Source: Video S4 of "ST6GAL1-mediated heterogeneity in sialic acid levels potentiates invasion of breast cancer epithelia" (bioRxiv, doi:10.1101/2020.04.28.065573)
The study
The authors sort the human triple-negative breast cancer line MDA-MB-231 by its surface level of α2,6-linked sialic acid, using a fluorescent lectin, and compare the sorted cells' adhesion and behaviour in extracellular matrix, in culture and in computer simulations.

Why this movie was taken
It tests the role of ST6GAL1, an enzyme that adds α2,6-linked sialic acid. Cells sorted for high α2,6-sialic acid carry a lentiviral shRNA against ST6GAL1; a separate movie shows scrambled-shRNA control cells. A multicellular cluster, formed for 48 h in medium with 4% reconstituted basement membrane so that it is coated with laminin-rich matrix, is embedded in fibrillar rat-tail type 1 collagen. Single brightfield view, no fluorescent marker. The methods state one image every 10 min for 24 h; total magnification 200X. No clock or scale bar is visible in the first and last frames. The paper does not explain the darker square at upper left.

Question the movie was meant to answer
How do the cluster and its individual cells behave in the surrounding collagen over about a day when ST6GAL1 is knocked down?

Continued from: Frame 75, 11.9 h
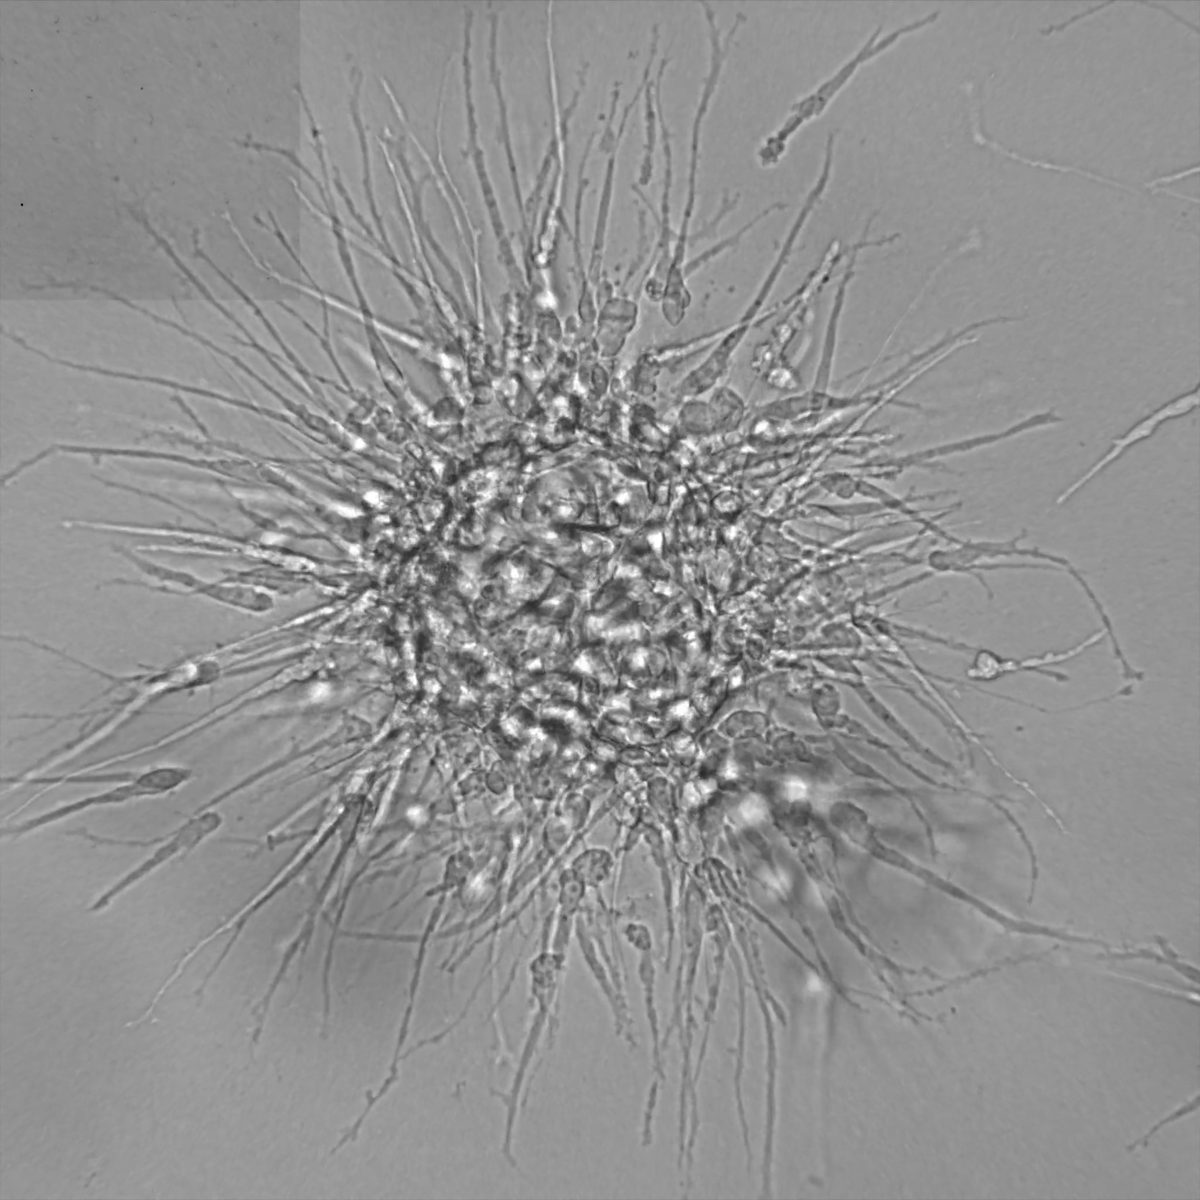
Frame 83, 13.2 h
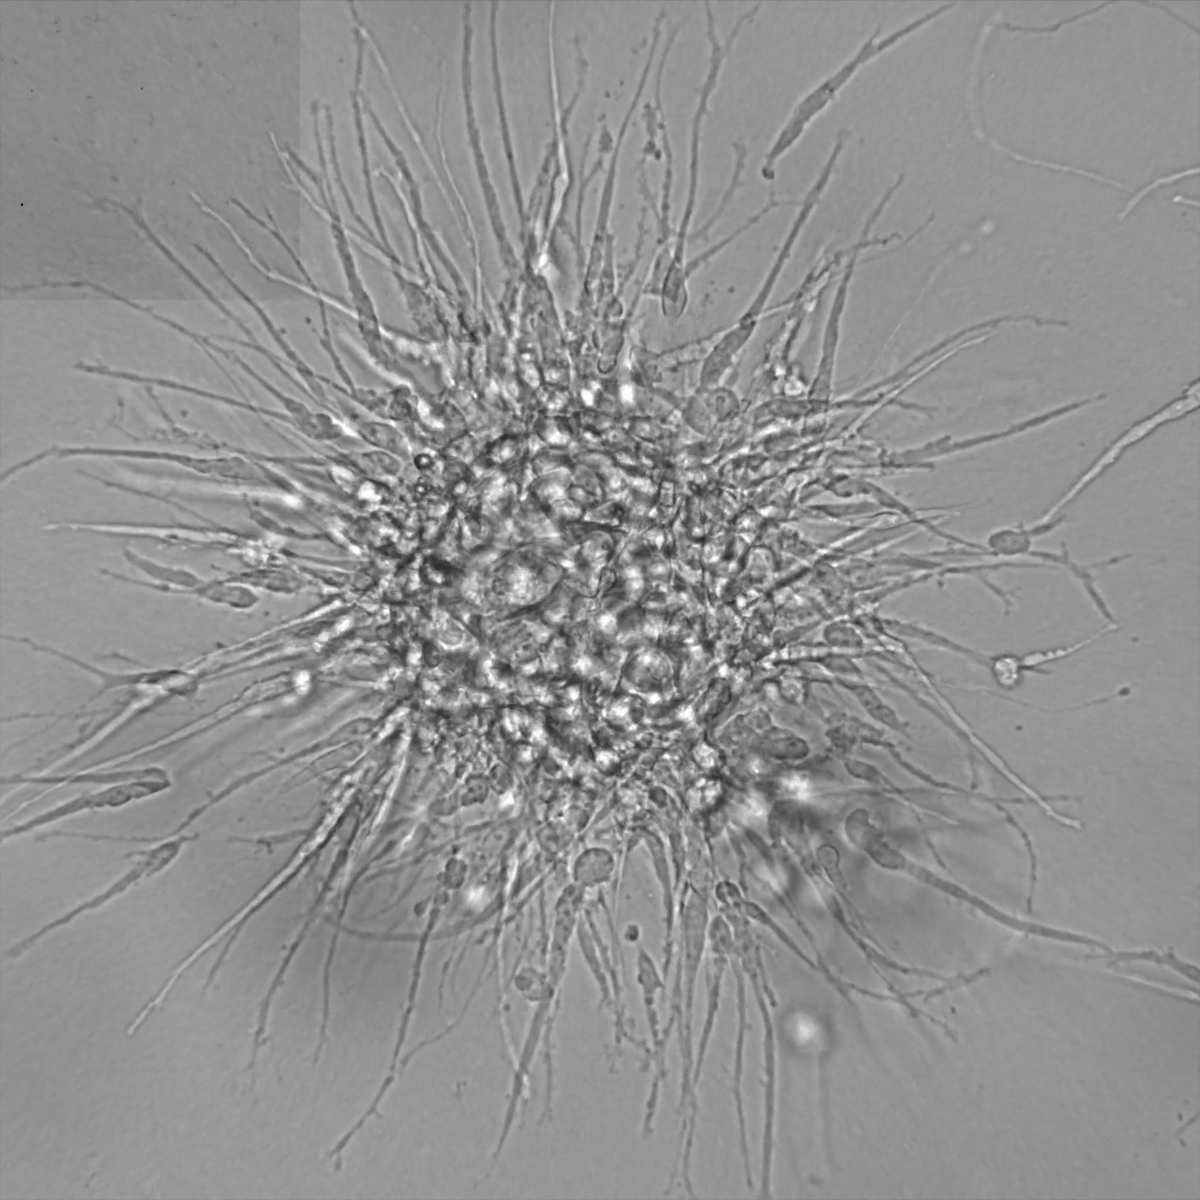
Exit is still uneven, with front extension and body movement out of step. The cell next to the forked-arm cell slides its rounded body roughly two body lengths outward, mostly late in the interval, while its bent front arm shortens. That suggests actomyosin pulling the body forward as a front adhesion lets go. An incoming cell lengthens toward it and meets it by 13.2 h, at least in projection. The forked-arm cell itself rounds up and barely moves.

Opposite, the spindle cell nearest the two blunt-rear leaders' outer edge pushes its front on by several cell widths, and its body follows less far. The lone cell stretches instead: its rear smooths but stays nearly in place, so its rhythm is not regular. A lower cell moves out, leaving a small round remnant, perhaps shed from a stuck rear.

The second seamed cell at the rim holds its bar until about 12.4 h, loses it by 12.6 h and breaks its oval outline into smaller lobes by about 12.7 h. That fits a mitotic cell leaving metaphase and dividing, but its daughters are not clearly resolved among the neighbours. The core persists.

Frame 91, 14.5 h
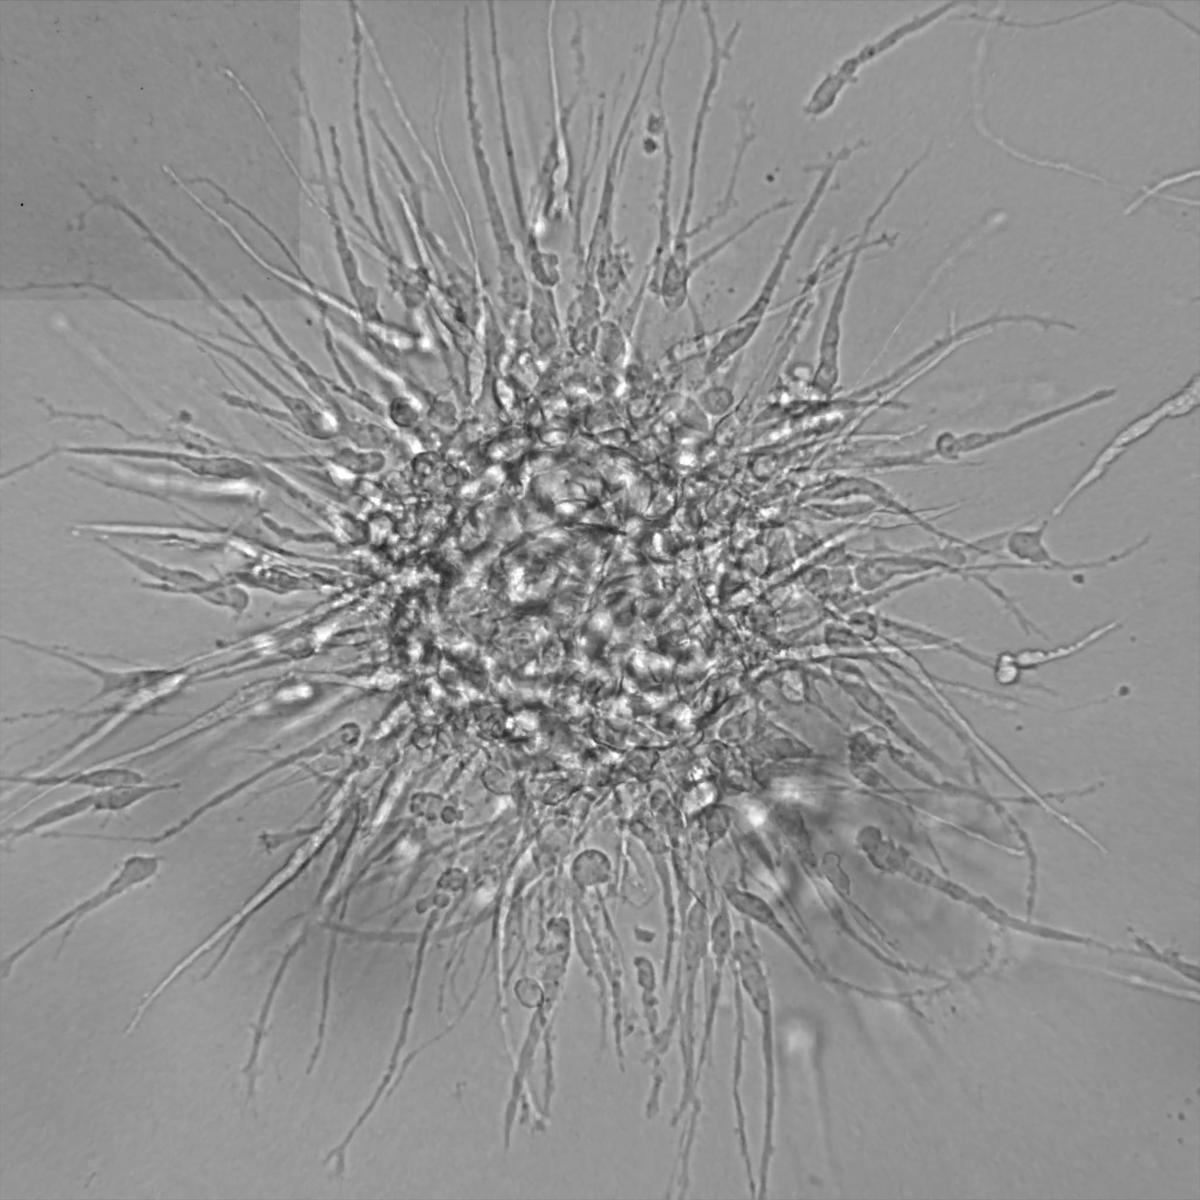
Rear release now comes as a snap in one cell. The lone spindle cell, whose rear had stayed put while it stretched, draws that rear in by about a body width or more, mostly between 13.4 and 13.7 h, then slows. A tiny round speck is left where the old tail tip was. This fits tension building against a stuck adhesion until it fails or membrane tears off, and supports shedding from a rear.

The cell beside the forked-arm cell lets go of its bent arm and now has a nearly straight outward front, while its body turns angular and moves slightly, still apparently touching the incoming cell. It has probably swapped one front adhesion for another. The forked-arm cell remains stalled, with a small bulge at its rear.

Opposite, the spindle cell beside the blunt-rear leaders now has its own blunt rear. On the clump side, another arm's body gains a rounded rear knob, perhaps starting release. A rim cell rounds up by 13.9 h, for division or detachment; the core persists.

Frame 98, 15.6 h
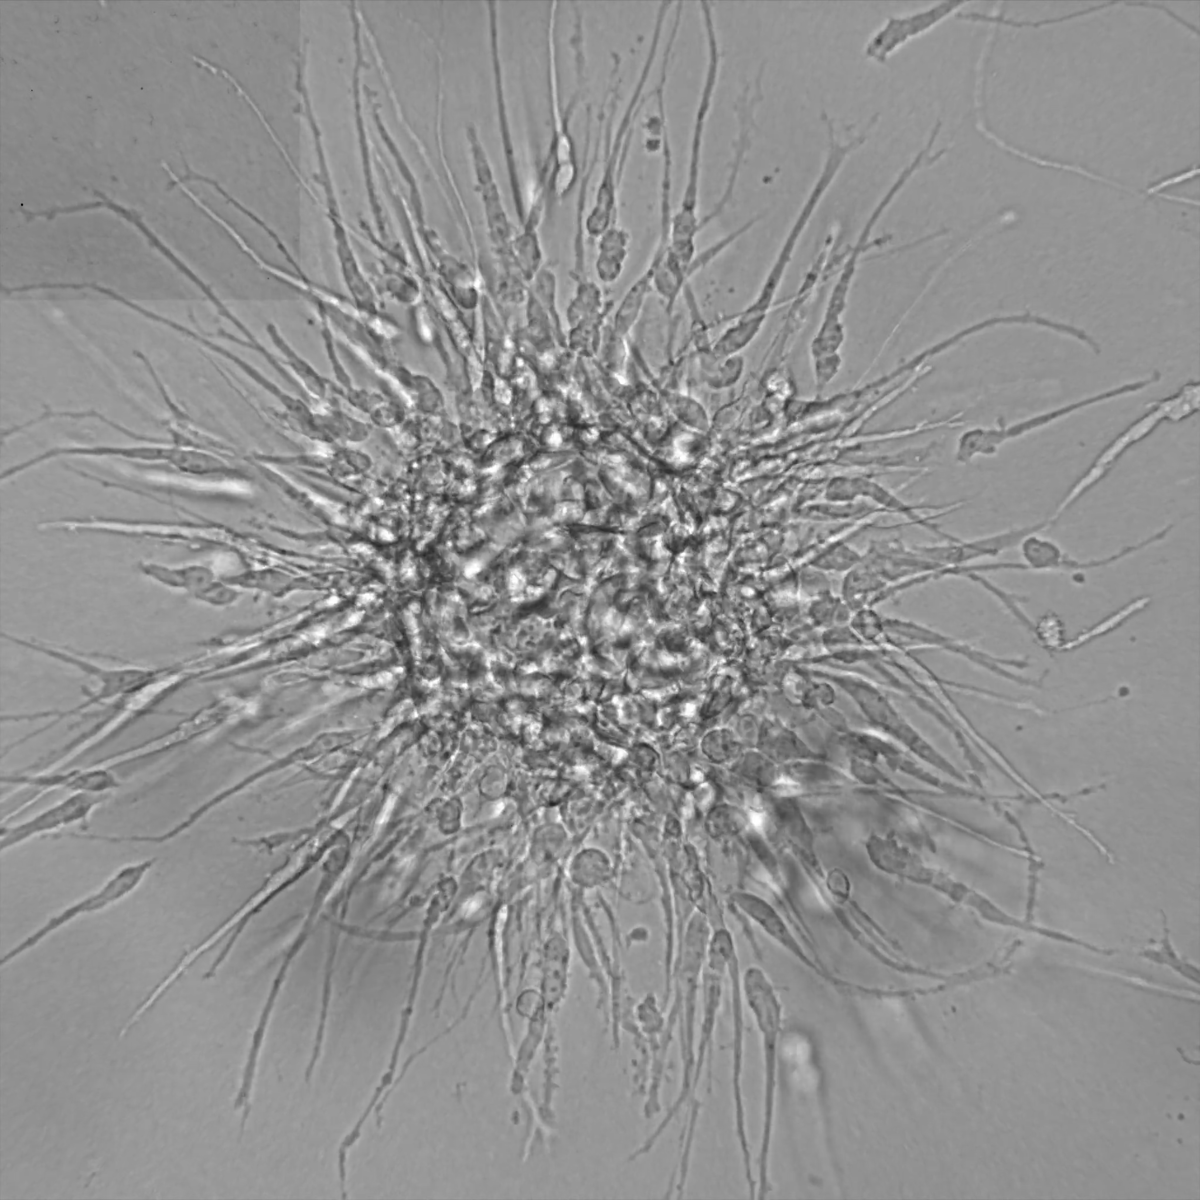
The forked-arm cell has restarted, so its second stall was also a pause. Its body advances more than a body width while its front gains less, and it ends rounded and granular behind a short, straight front. That fits actomyosin contraction pulling the body toward an anchored front, with blebbing possible. The cell beside it only rounds up and edges outward as its front lengthens. The next cell pushes its front further than its body and nears the incoming cell.

Body transport is now spreading among arms that had mainly lengthened. Several more bodies slide outward with blunt or lobed rears, and one front shortens sharply as its body advances, suggesting that front grips can fail too. A few thin processes look beaded, perhaps remnants of retraction or a dying cell.

A rim cell near the clump stays round throughout, which makes a quick mitosis less likely, though a slow one remains possible. The core persists, so knockdown cells are still leaving from the surface, at uneven rates.

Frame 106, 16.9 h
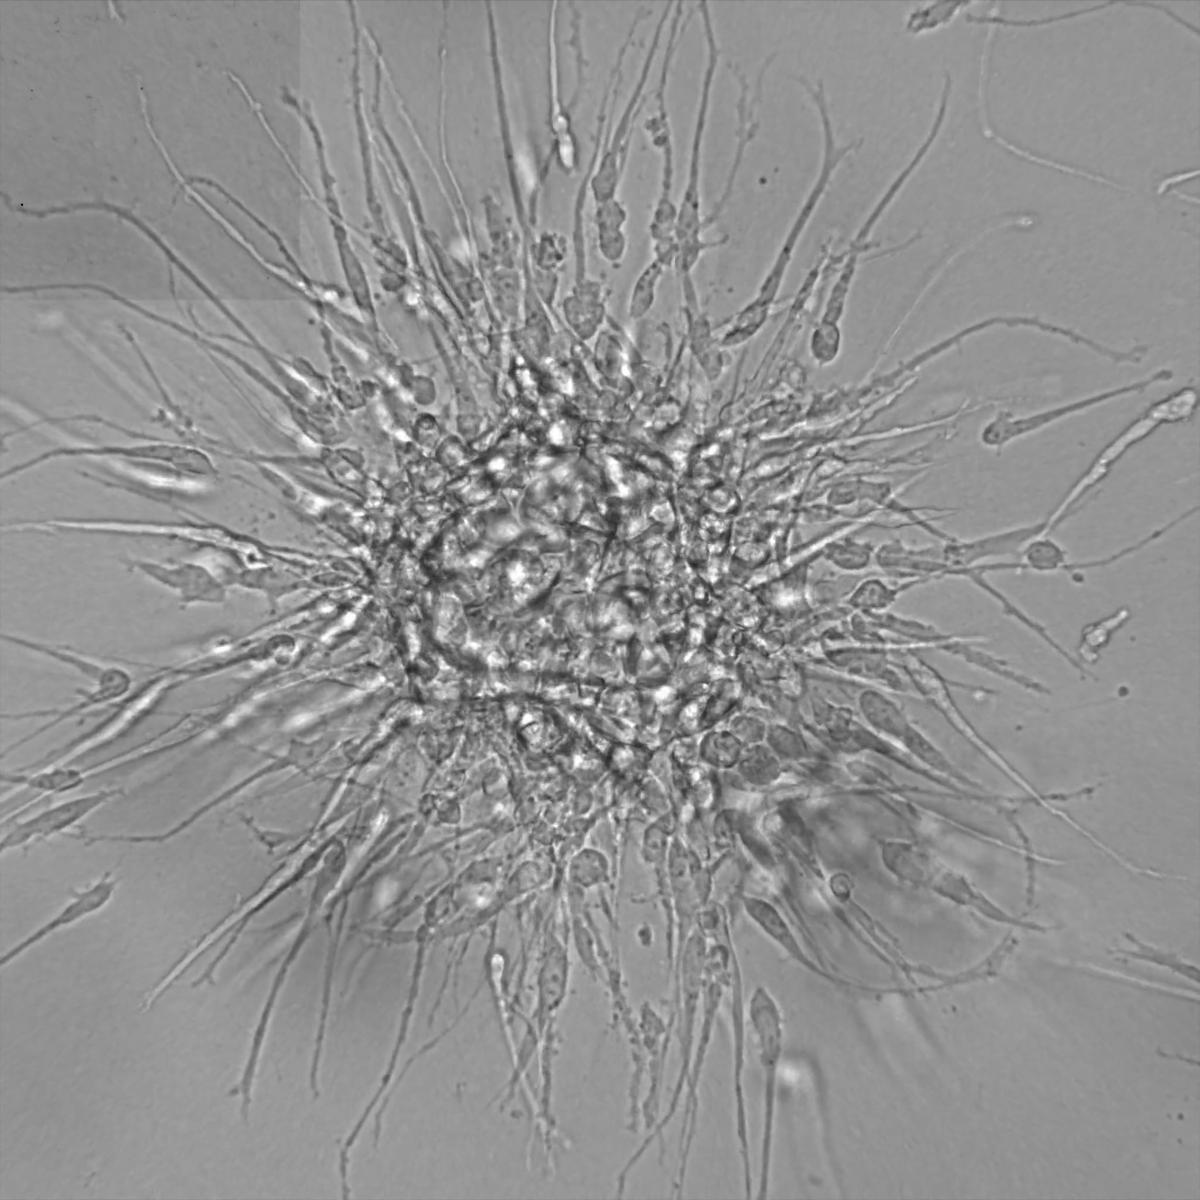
Outward movement now depends on which end of each cell gives way. The forked-arm cell's body gains more than a body width while its short front pulls back, leaving a compact cell by 16.9 h. Actomyosin probably overcame its front grip, so the anchored-front picture in my last note no longer holds; rounding before death is possible. Its neighbour barely moves but lengthens its outward front, and the next cell's process now meets the incoming cell, at least in projection.

The lone spindle cell keeps migrating out of the field: its blunt rear advances by more than a cell diameter. Its front is already beyond the view, so whether the cell is also shortening cannot be told. One blunt-rear leader slides outward, while the spindle cell beside the leaders rounds up nearly in place. Elsewhere, several arms gain ground, so protrusion has not run out.

The lower rim now looks more open, with individual cell outlines showing. Loosening probably contributes, but the focus changed too. The dense core persists as knockdown cells keep invading from its surface.

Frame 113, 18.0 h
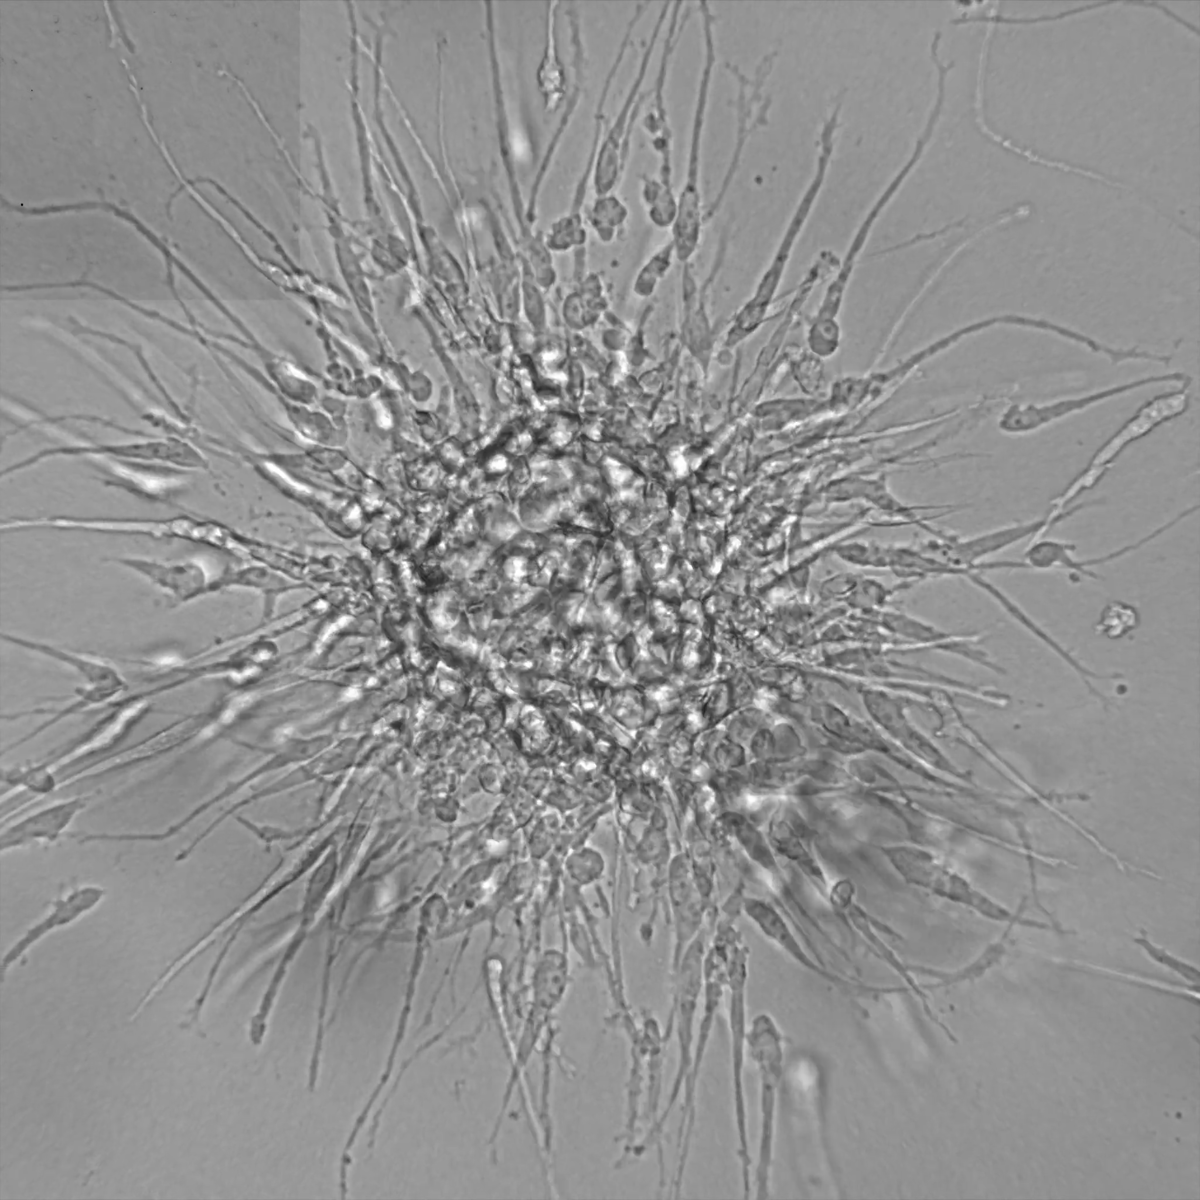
The forked-arm cell has given up its polarity. Its last short process is withdrawn by about 17.4 h, and it then stays round, granular and lobed, almost in place. Cortical contraction with blebbing, after its adhesions let go, is likely, and entry into mitosis or early death is possible. It has rounded and recovered before, so this may be another pause. Its neighbour does the reverse, turning from round to angular while its outward front holds.

Other cells still migrate. Beyond the rim above them, the outgoing cell with a rounded rear draws it in by about a body width and becomes a spindle, while its front gains similar ground. The incoming cell's bulk spreads toward the cluster. Some arms away from the clump lengthen by several body widths, but one on the lower side pulls its tip back to a knob, showing that long-held front grips can also fail.

Several bodies on the upper flank look more lobed, suggesting high contractility or stress. The core persists.

